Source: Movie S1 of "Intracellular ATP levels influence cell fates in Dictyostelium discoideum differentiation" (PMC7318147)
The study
The authors ask which properties of single, growing cells of the cellular slime mold Dictyostelium discoideum relate to later cell fate (stalk or spore), and use live imaging with fluorescent ATP sensors and inhibitors of ATP production.

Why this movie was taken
It is an evaluation of one sensor, DicMaLionG (MaLionG with codons optimized for Dictyostelium), a single-colour probe meant to be brighter when intracellular ATP is higher. Separate amoeboid cells (wild-type Ax2 background) express it. Left panel: DMSO (solvent control). Right panel: oligomycin, an inhibitor of mitochondrial ATP synthase, 2.5 µM final. The treatment is added at time 0. Colours are a false-colour intensity scale, from dark blue (low) through green and yellow to red/white (high). Spinning-disk-type confocal system (Dragonfly200), 60× oil objective, one image every 10 s for 25 min; the clock shows minutes:seconds, from -05:00 to 20:00. Scale bar 50 µm.

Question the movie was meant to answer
How does the sensor's fluorescence in individual cells behave over time under each of the two treatments?

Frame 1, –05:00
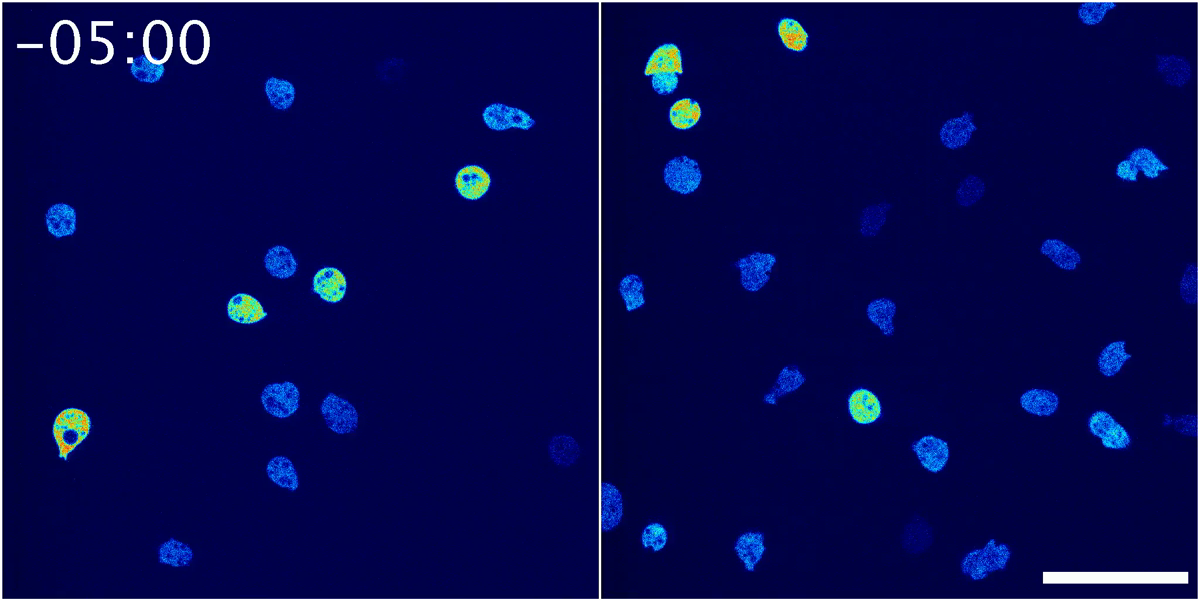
These are separate Dictyostelium amoebae, each carrying DicMaLionG throughout its cytosol. In MaLion probes, an ATP-binding bacterial ε subunit is inserted into a yellow fluorescent protein, and ATP binding makes it fluoresce more. Dictyostelium makes most of its ATP in mitochondria, where proton flow drives ATP synthase, and spends it on actomyosin motility, ion pumping and biosynthesis. Oligomycin blocks that proton flow, so adding it asks how far cytosolic ATP depends on respiration, and whether glycolysis or reserves can cover the loss. DMSO controls for the solvent and the act of addition.

Five minutes before addition, both populations are untreated and differ strongly from cell to cell: most cells give a low signal, while about four in each panel are several steps higher on the scale. This need not mean those cells are richer in ATP. A single-colour probe also reports its own amount, and expression commonly varies between Dictyostelium cells, so each cell's change from its own baseline will be more informative. The sensor fills the cytoplasm but is excluded from round compartments, probably macropinosomes, other endosomes or contractile vacuoles. Several cells have tapered or lobed outlines, consistent with an active cortex, though movement cannot be judged from one frame.

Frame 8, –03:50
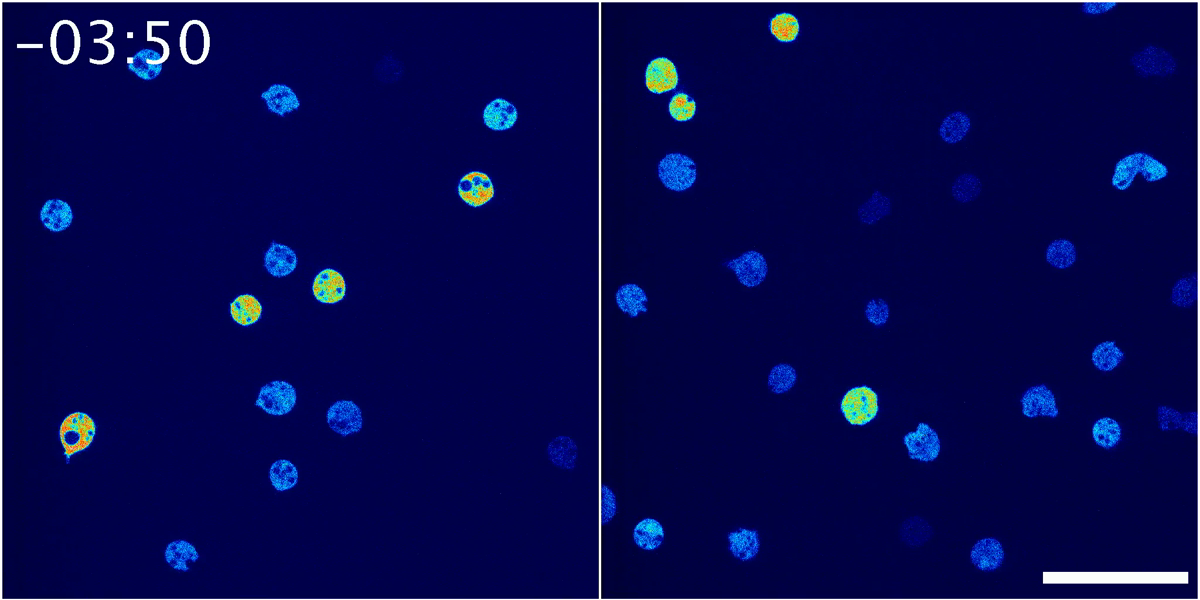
Both populations are still untreated, and their cortex keeps remodelling while the cells hardly travel. An elongated cell in each panel draws in its tail and rounds up within about 40 to 50 s, while a neighbour in the oligomycin-to-be panel pushes out a new projection. The brightest tailed cell in the DMSO panel loses its tail, then shows one again. Such cycles are typical of actin-driven protrusion and myosin II contraction, both ATP-consuming, although a tail could also leave the thin optical section. The sensor-free compartments also shift and change in apparent size, as endosomes or contractile vacuoles would.

The cells keep their bright-to-dim order, which fits differences in sensor amount but does not exclude lasting ATP differences. Nearly every DMSO cell, dim or bright, rises slightly within this first minute, while the oligomycin-to-be cells show no common change. A rise shared by one panel before any addition is more likely a focus or illumination shift than many cells raising ATP together, so small shared rises after time 0 need caution.

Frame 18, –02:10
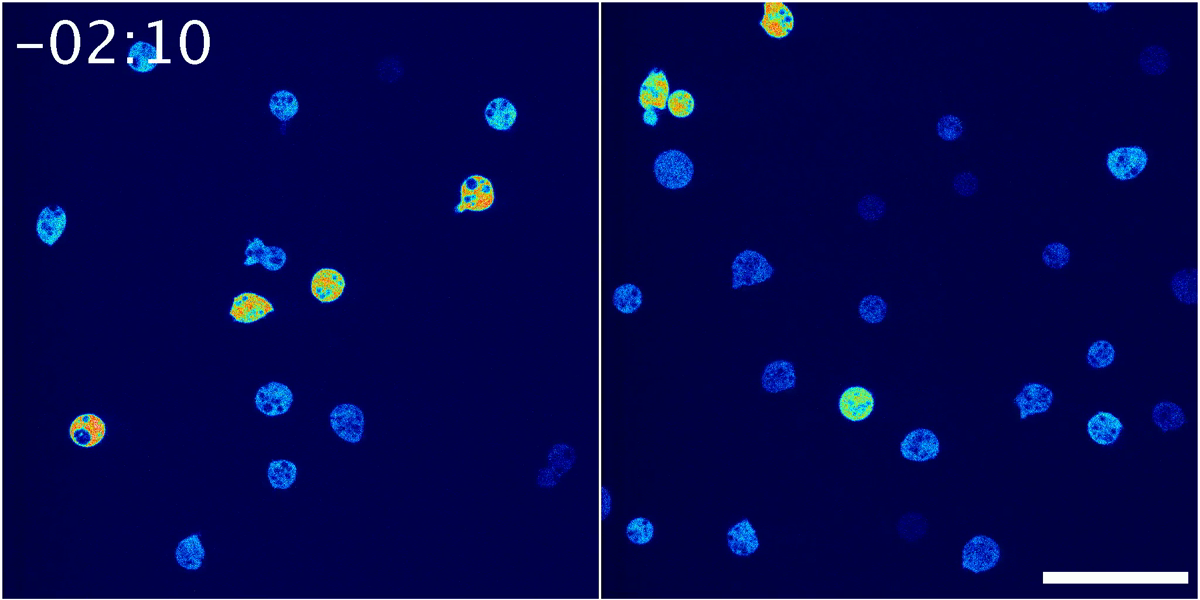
Both populations are still untreated and still spend energy on shape, extending and withdrawing lobes with little net travel. In the oligomycin-to-be panel, the bent, elongated cell gathers into a compact body within about 50 s, and a neighbour lower down withdraws one projection before showing another on its opposite side. Such switching suggests a cortex without stable polarity, with actin pushing at one site while myosin II probably retracts another. A DMSO cell near the centre builds a side lobe joined by a narrow neck over more than a minute. This is probably a protrusion, since nothing here establishes division. A small sensor-filled body beside one bright cell could be a lobe joined outside the section.

The cells keep their bright-to-dim order. The two bright central DMSO cells again read slightly higher, one while elongating, so rounding cannot explain that cell's rise. Focus drift or a real ATP change remains possible, and the baseline is not perfectly flat.

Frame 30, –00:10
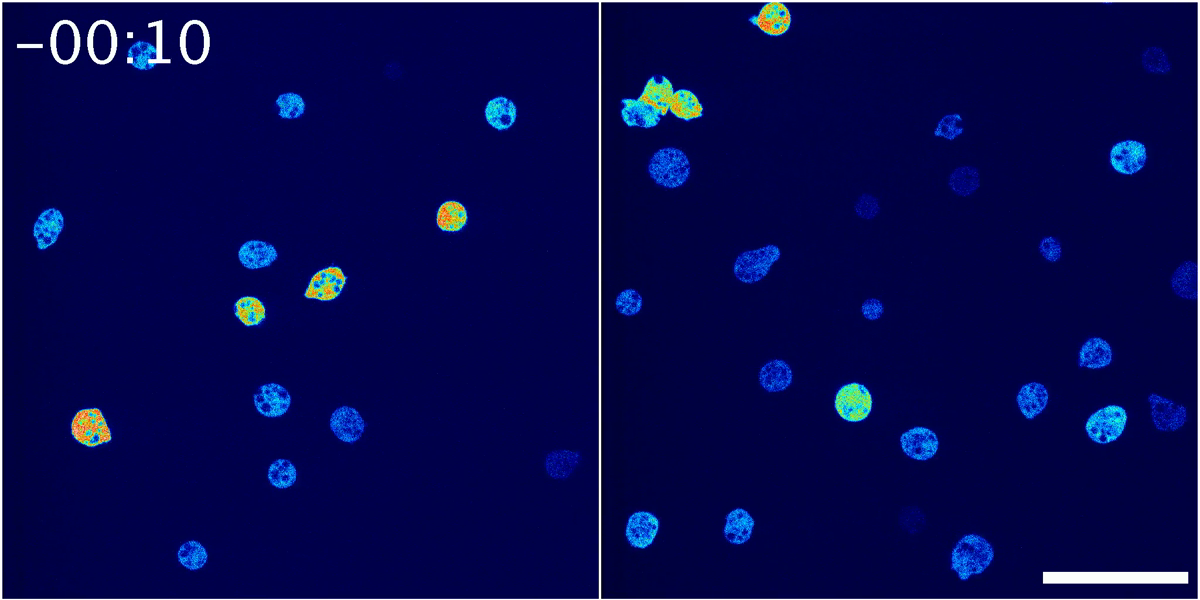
These are the last seconds before addition, and the untreated amoebae are still motile, with no shared rise or fall in DicMaLionG signal. The bright, tailed DMSO cell shows that its projection was a front, at least this time: the thin process widens, cytoplasm fills it, and the body follows by roughly 12 µm before rounding up. Actin probably drives the extension and myosin II the rear's retraction. The necked DMSO cell draws its lobe back into one oval body, supporting protrusion rather than division.

In the bright lower-left DMSO cell, a large sensor-free compartment reaches the edge and disappears within about 20 s, before the cell spreads. A contractile vacuole may have discharged, though it could simply have left the section.

The small body beside a bright cell in the oligomycin-to-be panel now looks like a separate cell, not a lobe: it enlarges to full size yet stays dimmer than its touching neighbours. Each cell thus keeps its own level, the baseline for judging treatment.

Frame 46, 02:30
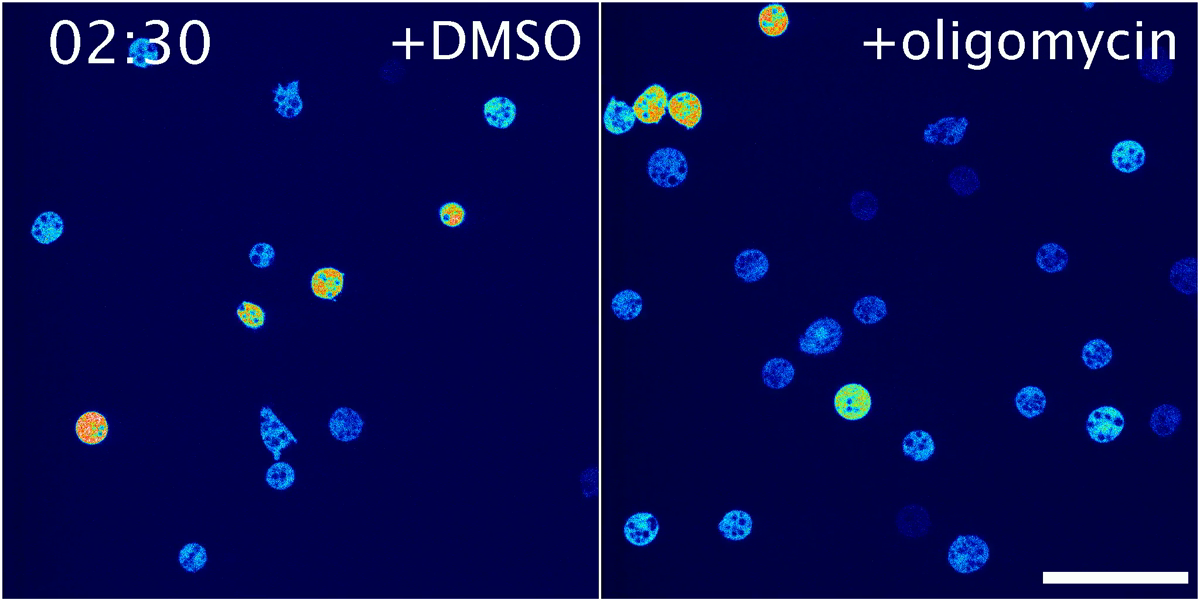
Two and a half minutes into oligomycin, the cells show no collapse in DicMaLionG signal. Nearly all of them, dim and bright, read a few per cent higher on the scale than before addition. Most DMSO cells change less, but the brightest edges up and the panel as a whole drifts slightly upward, so this small rise is not good evidence of an oligomycin effect; a focus shift on adding liquid could contribute. The inhibitor may not yet have blocked ATP synthase fully, or glycolysis and reserves may be covering the loss; the sensor cannot separate these.

Oligomycin-treated cells still have enough ATP to change shape. The lobed cell draws in its projection by about 01:40, while a dim cell above it elongates. A large cell newly in view, probably settled or displaced during addition, loses a necked lobe, then tapers at the opposite end and becomes compact. Rounding occurs in DMSO too, and there one cell rapidly throws out several pointed processes by 02:30. The bright lower-left DMSO cell again shows large compartments that vanish by 01:40, consistent with continuing contractile-vacuole cycles.

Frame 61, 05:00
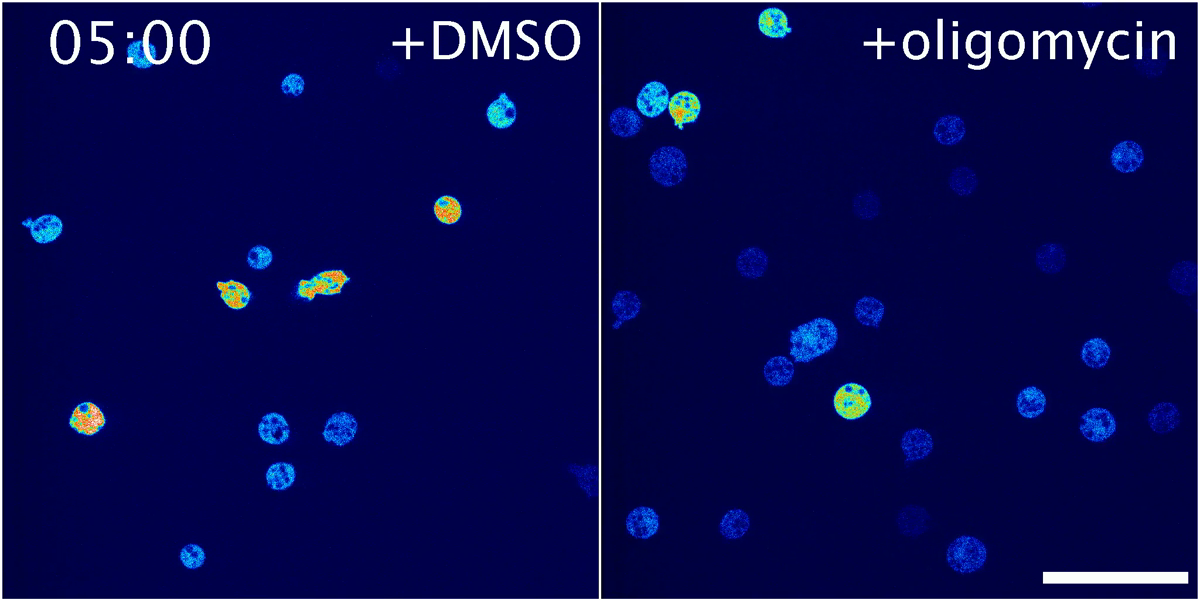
Oligomycin-treated cells are now losing DicMaLionG signal, most likely because ATP use is outpacing what glycolysis and reserves supply once mitochondrial synthesis is blocked. Signal holds until nearly four minutes, then many cells fall steeply within about a minute, each on its own schedule. Among the three touching cells, the dimmest drops first, the middle one follows, and the third has only begun to decline. The bright cell at the top also falls, while the bright lower-central cell and the large elongated cell still hold. Such staggering argues against focus drift or bleaching and suggests cells differ in ATP reserves, demand or inhibitor uptake. Cytosolic acidification could also dim a YFP-based sensor, although MaLion probes are reported to have low pH sensitivity (PMC9221525).

DMSO cells keep their signal; the two bright central ones elongate and extend lobes, so ordinary motility need not deplete them. Most treated cells are already compact, and from about 03:00 their outlines change less than before addition, so the cortex grows quiet while the signal is still high or only starting to fall. A few declining cells nevertheless form small projections, perhaps blebs or short pseudopods.

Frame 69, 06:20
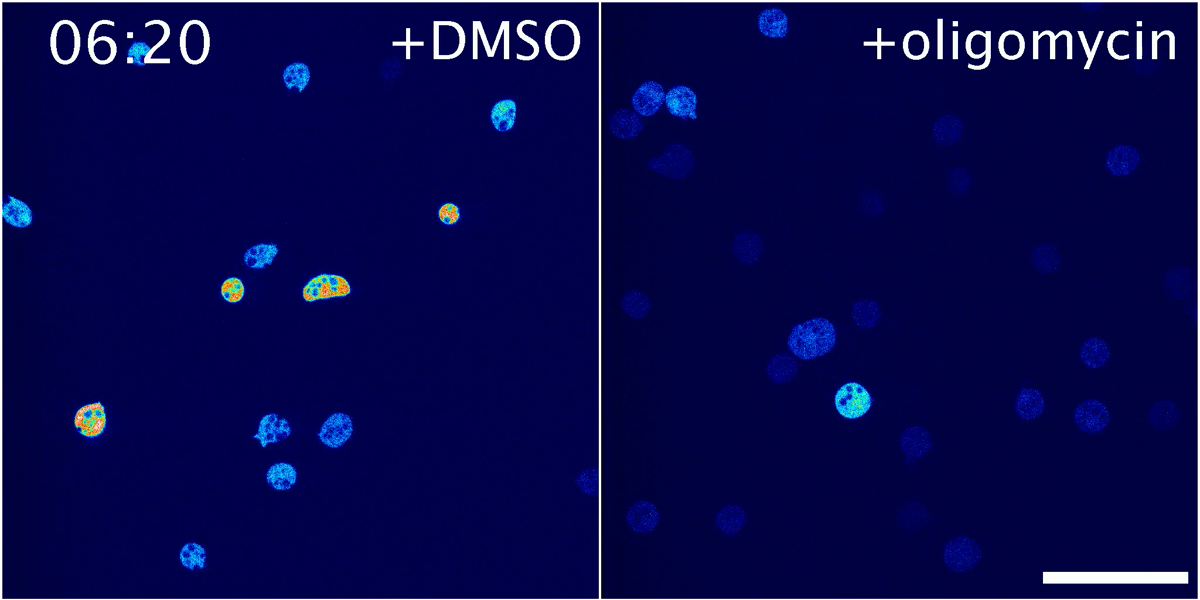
Oligomycin-treated cells now lose DicMaLionG signal almost throughout the population, so glycolysis and reserves are probably not sustaining their former ATP level without mitochondrial synthesis. The cells that held out earlier were delayed, not resistant. The third touching cell falls steeply but still reads a little above its middle neighbour at 06:20; the bright cell at the top drops over the same period. The bright lower-central cell declines more gradually and remains the brightest, while the large cell dims late and becomes more oval. Cells that were already dim fade further. The remaining signal could be residual ATP or the fluorescence of ATP-free sensor, and acidification could still contribute.

Treated outlines, quiet just before the fall, become a little livelier during it. Several cells show small points, and the cell below the touching trio starts a blunt lobe at about 05:50, after most of its signal is gone. A bleb driven by cortical contraction is one guess; a last actin-driven pseudopod is another. DMSO cells keep their signal while spending energy on movement: the leftmost cell broadens a narrow projection, moves its body into it and travels to the field edge, as expected of actin-driven advance with rear contraction.

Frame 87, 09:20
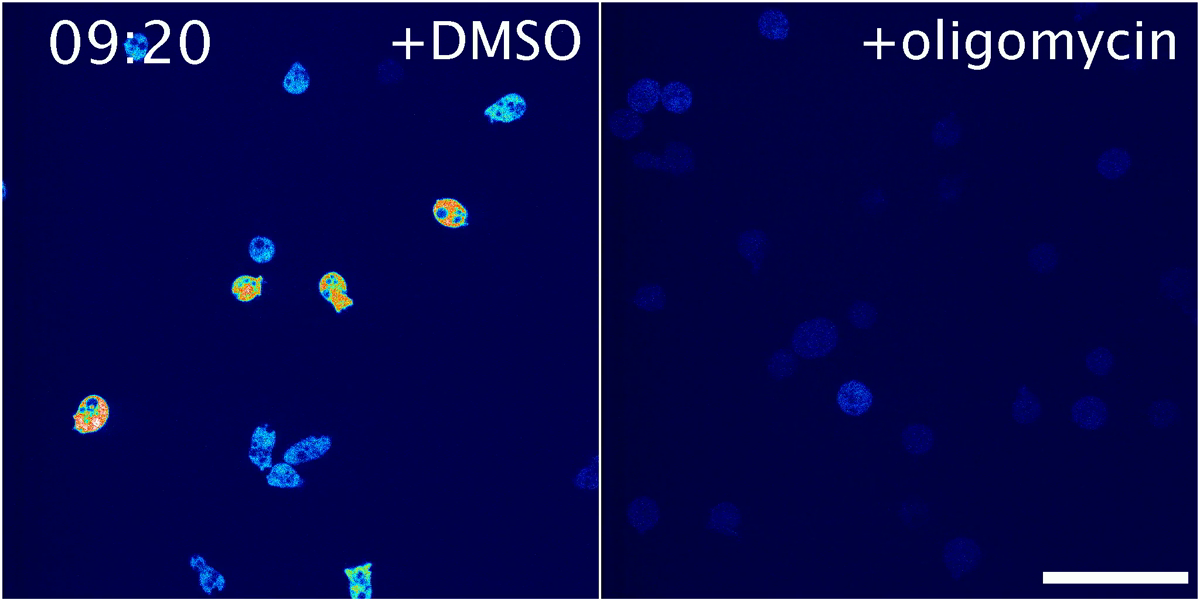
Oligomycin-treated cells have now almost all settled at a low DicMaLionG signal, so block of mitochondrial synthesis probably leaves ATP at or below what this sensor can resolve. The last holdout, the bright lower-central cell, drops steeply until about 07:50 and then fades slowly, as do the touching pair and the large cell. It still reads highest, although it began below the bright cell at the top; this fits its late fall, with its ATP perhaps still running down. Nothing recovers, so neither glycolysis nor reserves visibly restores the signal. The dim cell below the trio lengthens its blunt lobe until about 07:30, reaching roughly 20 µm overall, and then holds that shape. Other treated cells stay in place and mostly round, with a few small points.

DMSO cells keep their levels while spreading, elongating and travelling: the leftmost crawls almost out of view and another enters from below. The bright lower-left cell is small and round at 07:50, then spreads with a lobe by 08:20. Its brighter cytoplasm lies opposite large sensor-free compartments, so the unevenness may reflect crowding by vacuoles rather than local ATP.

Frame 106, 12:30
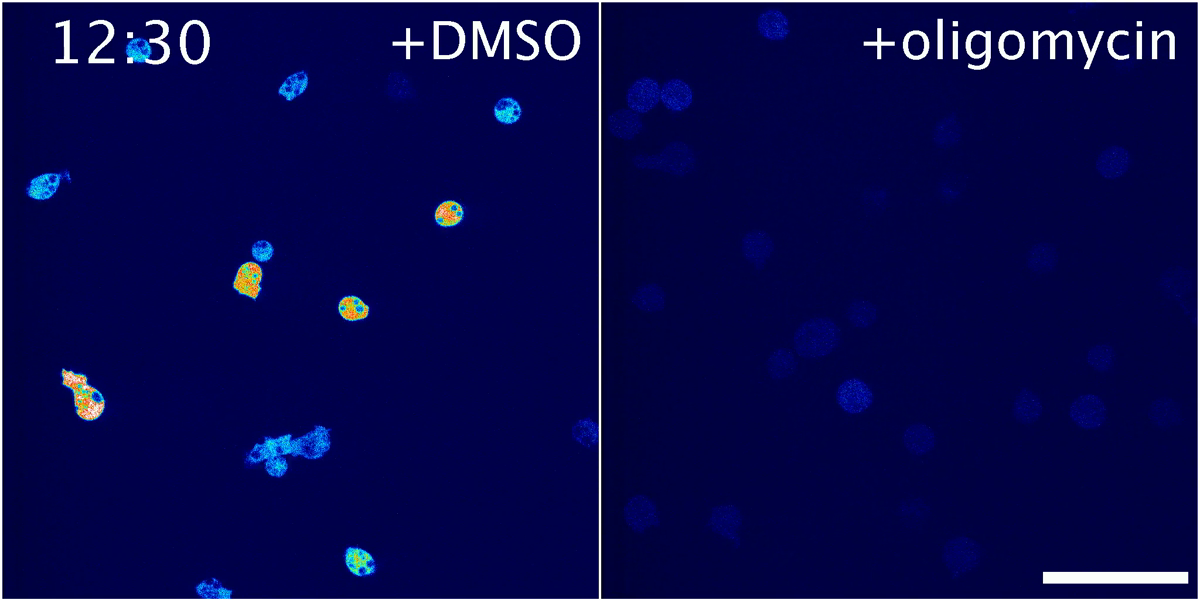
Oligomycin-treated cells stay in the low-signal state more than eight minutes after the fall began, so glycolysis and reserves still bring about no visible recovery. The lower-central cell keeps fading and is now almost level with the bright cell at the top and the touching pair, so its lead was a delay. DMSO cells imaged over the same period keep their levels, so bleaching alone is a poor explanation. Treated cells hold their positions and are mostly round, with only a few small points or tapered outlines, and the cell with the blunt lobe keeps it almost unchanged. Too little ATP probably remains for sustained actomyosin-driven crawling or for retracting that lobe.

DMSO cells keep crawling without dimming. The leftmost cell reverses from the field edge and moves back in by roughly 14 µm, ending with a thin process on its leading side. The bright lower-left cell rounds up by 09:50, then from about 11:00 pushes out a front that becomes a necked lobe as bright as its body, so the sensor shows no local ATP depletion there. The bright upper-right cell shrinks to a small disc at 12:00 and returns by 12:30, probably by leaving the optical section, yet stays bright. Such shape or height changes therefore do not mimic the oligomycin drop.

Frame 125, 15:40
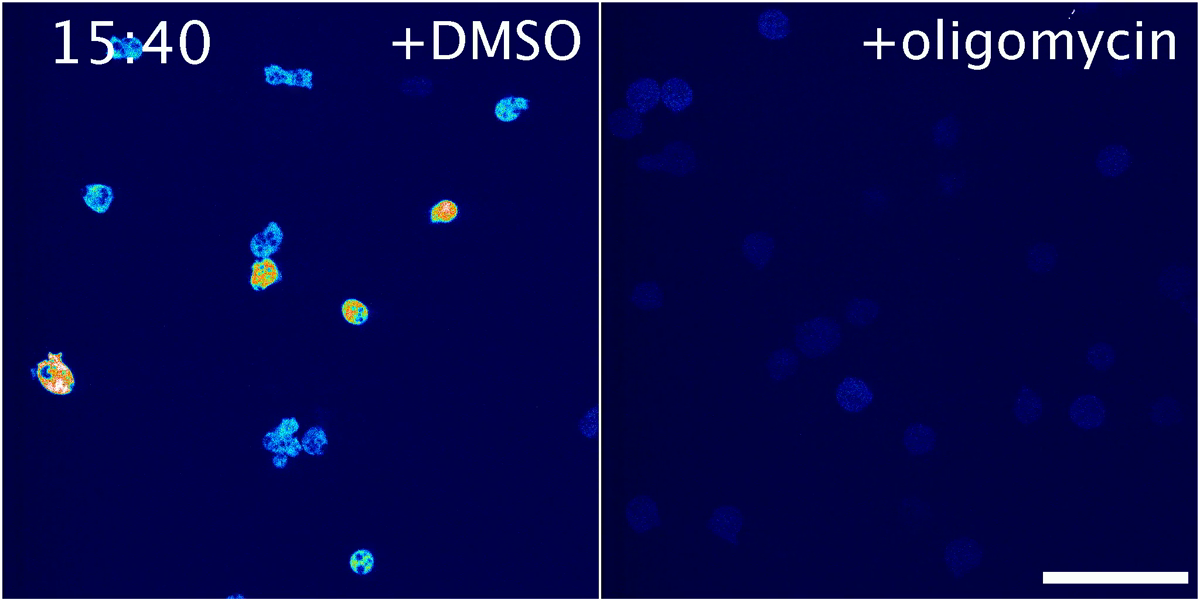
DMSO-treated cells keep crawling with their DicMaLionG signal intact, so mitochondrial supply probably keeps pace with motility. The leftmost cell advances about 19 µm into the field, mostly before 15:10. Its thin leading process broadens by 13:00 and the body follows, as at a pseudopod. The bright lower-left cell moves its body into its necked lobe by 14:40, travels about 12 µm, then becomes compact. Its rear compartment disappears by then and another is evident near the front, consistent with contractile-vacuole discharge and refilling, or with macropinocytosis. A dim upper cell becomes dumbbell-shaped; a stretched crawling cell or early cytokinesis could explain this.

The bright central cell touches a dim neighbour, yet both keep their own levels.

Oligomycin-treated cells show no recovery and stay put, mostly round, with only slight outline changes. Their loss of travel is thus sustained, as expected under energy limitation, though residual ATP remains unknown.

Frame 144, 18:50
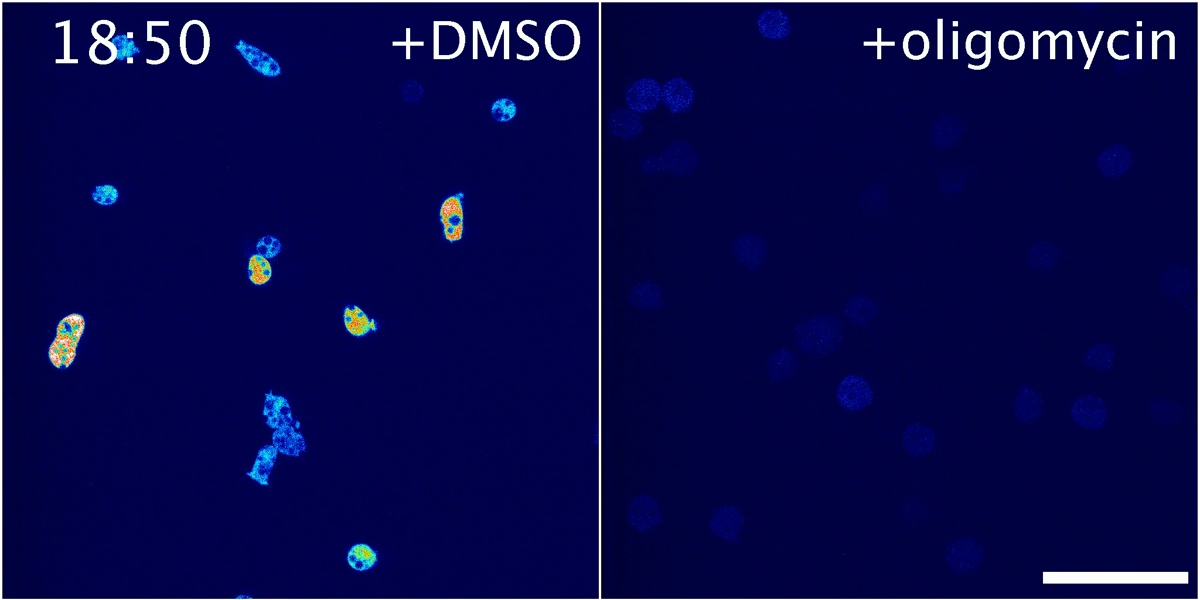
DMSO-treated cells go on paying for protrusion and crawling without losing DicMaLionG signal. The bright lower-left cell repeatedly pushes a front from the same end: a lobe at 16:10, a forked projection by 17:50, then a broad extension into which the body flows, carrying it about 12 µm. This suggests a more persistent actin-driven front than before. The upper cell that looked dumbbell-shaped stays in one piece and becomes a tapered, travelling cell, which supports crawling over cytokinesis. In the lower cluster, the small third cell almost vanishes by about 16:40, then grows from about 17:20 into an elongated cell at nearly the same place. It probably left and re-entered the optical section, as a cell lifting and settling would. The bright central cell puts a lobe past its dim neighbour from 18:00 and has withdrawn it by 18:40, and each keeps its own level.

Oligomycin-treated cells show neither recovery nor appreciable travel nearly 15 minutes after the fall began. Their low-signal state is therefore stable, probably because glycolysis cannot restore ATP to a level the sensor resolves.

